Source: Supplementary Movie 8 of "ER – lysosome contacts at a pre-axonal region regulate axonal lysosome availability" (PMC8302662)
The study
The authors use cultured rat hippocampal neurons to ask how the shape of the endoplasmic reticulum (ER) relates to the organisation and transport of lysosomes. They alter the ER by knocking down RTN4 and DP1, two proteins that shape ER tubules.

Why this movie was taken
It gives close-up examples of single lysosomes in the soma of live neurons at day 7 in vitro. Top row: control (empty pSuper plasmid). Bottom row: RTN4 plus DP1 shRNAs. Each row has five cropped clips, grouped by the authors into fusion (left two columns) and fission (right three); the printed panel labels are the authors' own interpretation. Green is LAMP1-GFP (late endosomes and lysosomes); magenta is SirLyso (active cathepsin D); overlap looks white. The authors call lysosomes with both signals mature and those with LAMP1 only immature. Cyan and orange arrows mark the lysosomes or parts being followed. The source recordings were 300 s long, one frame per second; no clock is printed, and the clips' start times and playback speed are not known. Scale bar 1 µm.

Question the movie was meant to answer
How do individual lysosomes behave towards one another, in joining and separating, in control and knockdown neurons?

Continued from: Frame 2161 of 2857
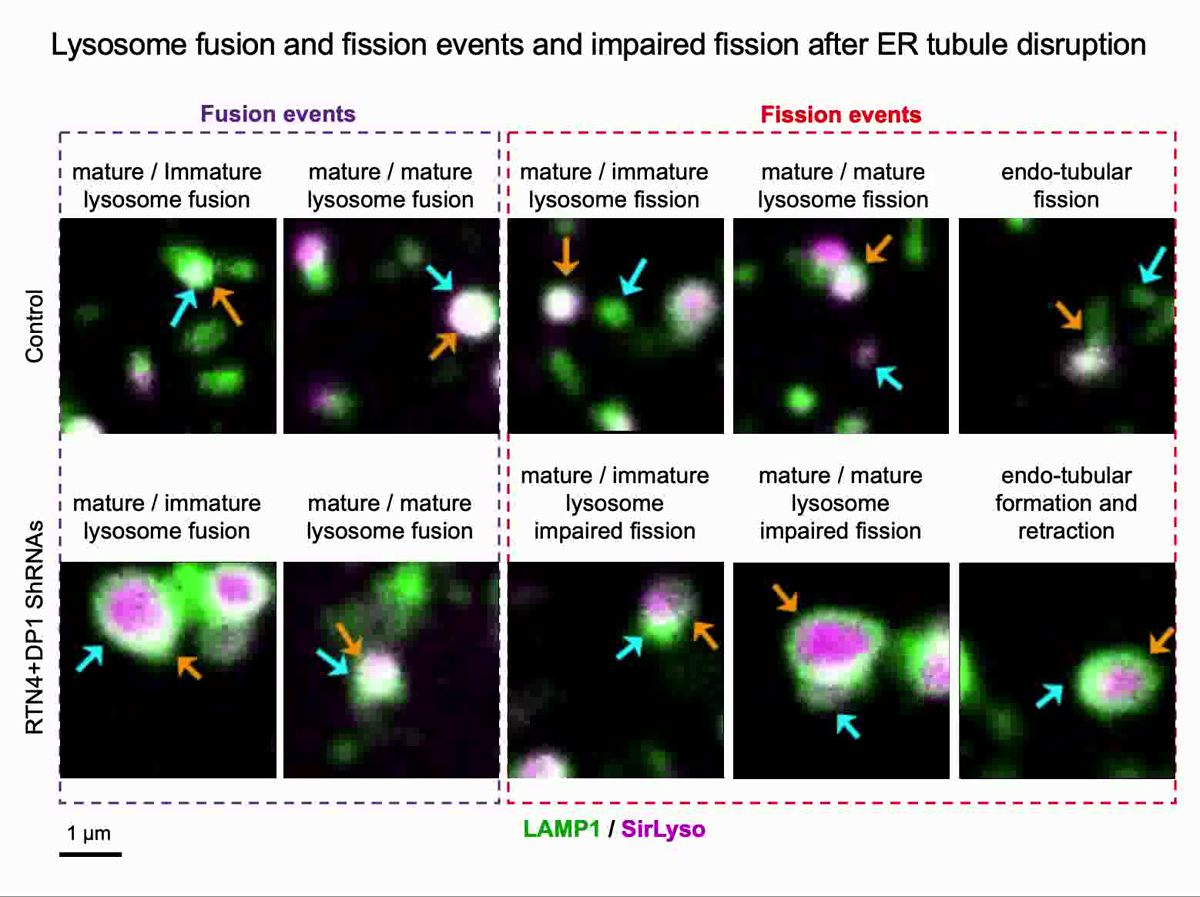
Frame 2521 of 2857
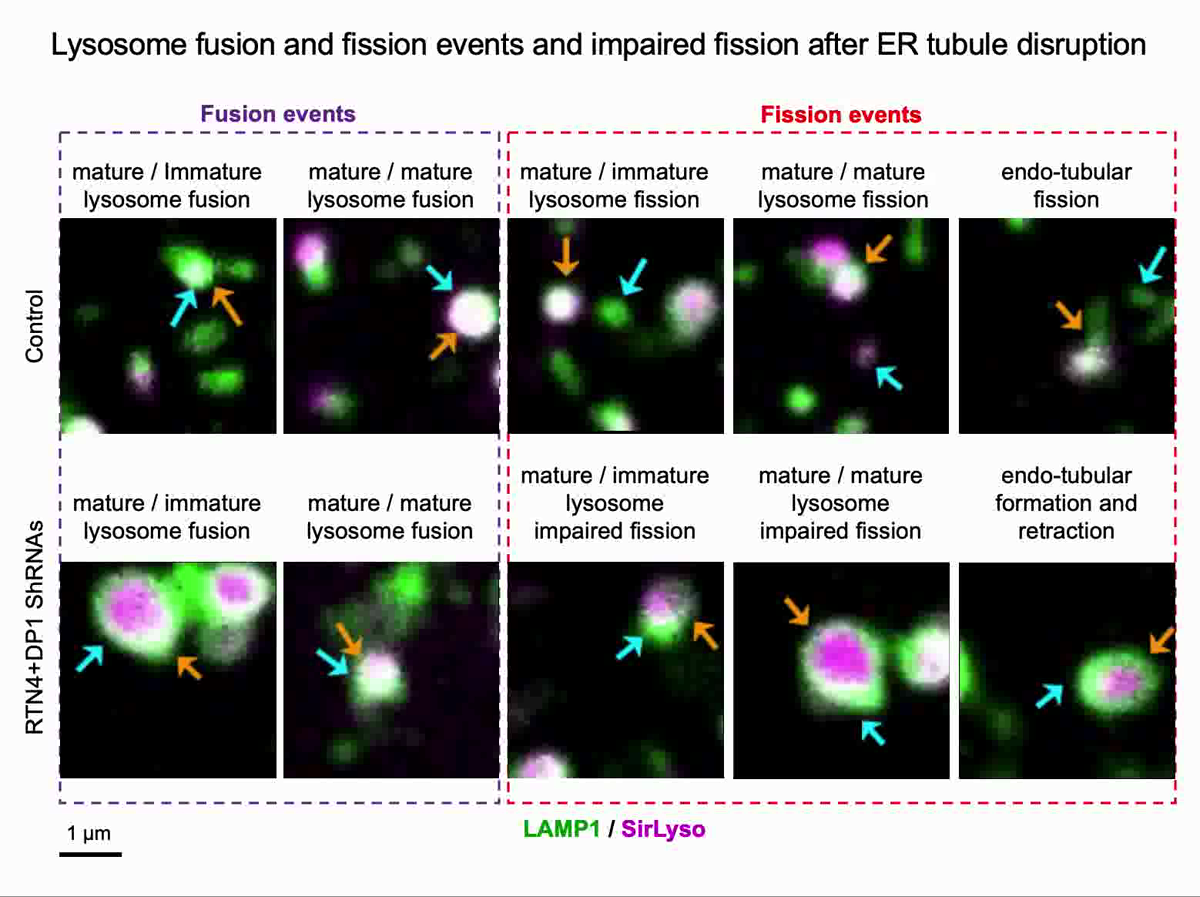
In the knockdown neuron, the small partner sinks into the swollen lysosome's outline rather than leaving it. It shortens against the large body around frame 2346, shows again as a dim lobe by 2401, then fades to a faint fringe. While the lobe is still visible, a LAMP1-rich corner grows beside it from the large body's rim and becomes a sharp point, so the corner is not simply what remains of the lobe. No dark gap opens at any point. A bud that kept its membrane neck could recoil like this under tension, as in the first impaired-fission clip. The sharpening corner suggests some outward pull, so weak traction alone now looks less likely than it did in my last note.

The cathepsin D-filled core goes from broad to rounder. Only weaker SirLyso reaches into the corner, where LAMP1 is strongest, so mixing of contents is unproven. As the lobe vanishes, the double-positive band over it widens, so the dim partner could instead have rolled behind the large lysosome and partly out again. The neighbour that had swung away returns, and a LAMP1 bridge to the large body brightens again, another contact that tightens instead of letting go. The tubule clip is still on hold.

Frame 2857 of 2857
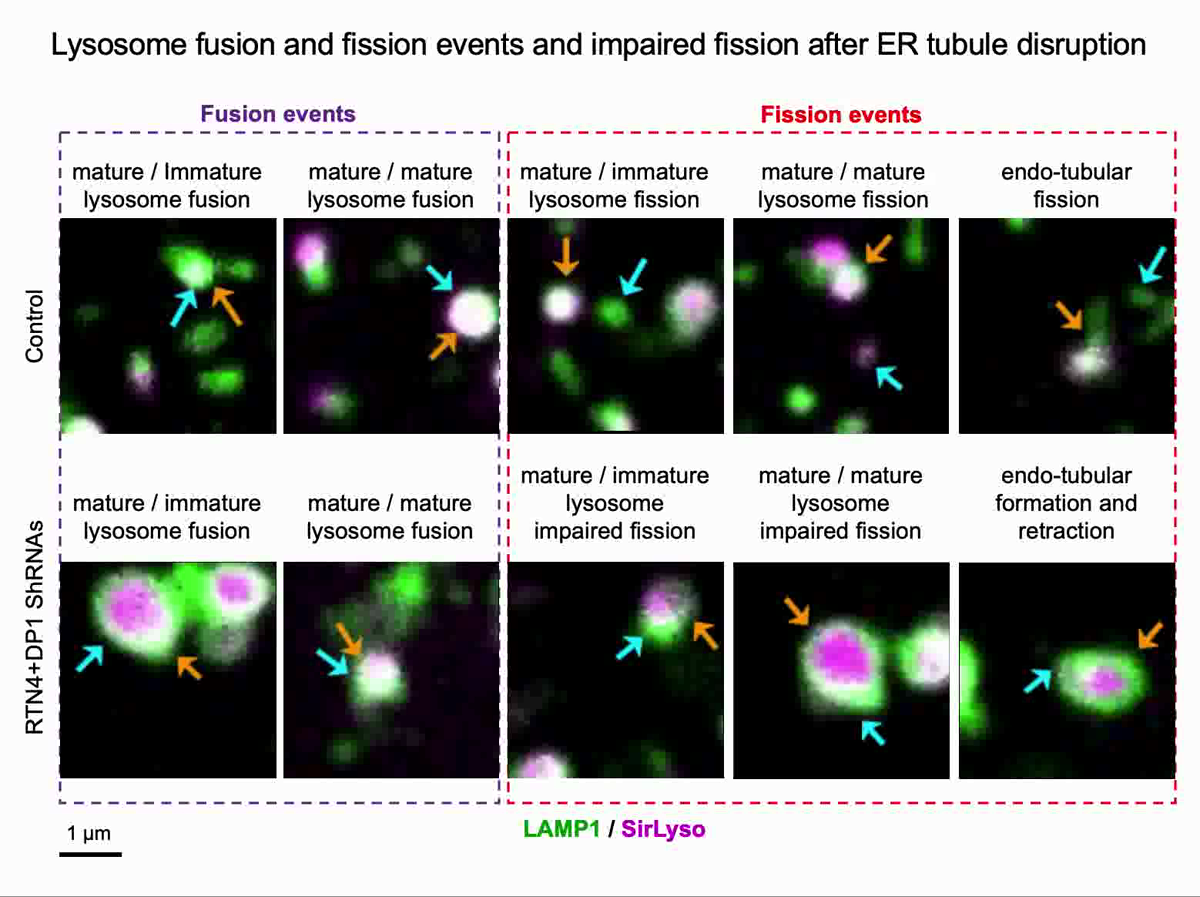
The swollen knockdown lysosome makes a membrane tubule and then takes it back, so the neuron can still tubulate lysosomes after RTN4 and DP1 knockdown. The LAMP1 rim first draws to a point, then extends a thin process at least 1.4 µm long, pulling its base into a taper, as expected if a motor, probably kinesin, hauls membrane along a microtubule. SirLyso stays mostly in the body, so active protease is retained, as in the control tubule. The tubule then collapses, its tip swelling into a LAMP1-rich bulge that merges into a rounded rim. No free fragment is seen, and the lysosome's LAMP1 signal ends no lower than it began. Membrane tension would cause this recoil if the pull ended before scission. Failed cutting and lost traction are hard to separate here: in dendritic cells without kinesin-1, tubules also form but fail to detach (PMC7156633).

The tip reaches the crop edge beside another LAMP1 structure, so a small piece lost there could be missed. Across the clips, knockdown lysosomes still move, join and deform, but none of the marked fission candidates clearly divides, which fits a late block at scission. Selected single examples cannot give rates, and without an ER label, missing ER contact remains inferred.

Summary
Neuronal lysosomes exchange membrane and cargo by meeting, joining and dividing. Clips play in turn without a clock, each freezing at its end, so frame numbers give order, not real durations.

In control neurons, cathepsin D-positive lysosomes travel to larger partners and join them (frames 1–361); the second pair rounds into one body by about 406. A lysosome and a LAMP1-only bud travel together, then part with a dark gap (451–731). Another sheds a small body dim in both markers (751–911), and a third extends a LAMP1 tubule that breaks between 1006 and 1011, leaving a free piece and a stub.

After RTN4 and DP1 knockdown, a LAMP1-only body merges with the rim of a swollen lysosome (1081–1231). Two SirLyso-positive lysosomes meet, show two foci again, then compact into one (1286–1471). One bud twice stretches and recoils (1481–1741), another sinks into its large partner's outline while a LAMP1-rich corner grows beside it (1741–2521), and a tubule extends, then retracts (2576–2800). Motors probably supply the pull; scission appears to be the missing step, possibly because tubular ER contact is lost.

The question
Partly answered. Control lysosomes approach, join and separate: joining shows in frames 1–406, and separation is clearest at 631–731 and at the tubule break by 1011. Knockdown lysosomes still join (1081–1471), but their marked buds or tubule return without visible release (1481–2857). In the stretched knockdown pair the junction never darkens, whereas the control junction falls almost to background. This supports impaired separation with joining preserved.

Fusion is not proven, because docking or overlap in depth could look the same, and some separations could be undocking. Not every knockdown contact is locked: a LAMP1-rich compartment pulls away from one fusion partner (1286–1441), though dim signal remains between them. The first impaired-fission clip is no longer than the control one, so its bud might have divided later; the swollen pair is shown for much longer. One selected clip per category gives no rates, and the unlabelled ER leaves the mechanism inferred.

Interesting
1. Active cathepsin D divides unequally. One control bud leaves without visible SirLyso (731), while another small product carries some, along with dim LAMP1 (771–911). Division may sort membrane from lumen by route, or small volumes may fall below detection. Moderate confidence. Test with a soluble lumenal dye, tagged cathepsin D and SirLyso together.

2. In swollen knockdown lysosomes, the SirLyso core stays compact and may sit off-centre while the LAMP1 rim draws into corners or tubules; only weak SirLyso reaches the corner (2376–2857). The core could be dense undigested material, or simply too wide to enter a narrow tubule. Low to moderate confidence. Test with photobleaching recovery of a lumenal probe and correlative electron microscopy.

3. Some neighbours touch without merging: a LAMP1-only body brushes past a control product (681–731), the dividing control lysosome rests against a SirLyso-rich neighbour (831–911), and a knockdown neighbour swings away and back on a faint LAMP1 bridge (1801–2521). Contact may be insufficient for fusion, perhaps limited by SNAREs or tethers. Moderate confidence, since depth overlap is possible. Test with volumetric super-resolution imaging and photoactivated content transfer.

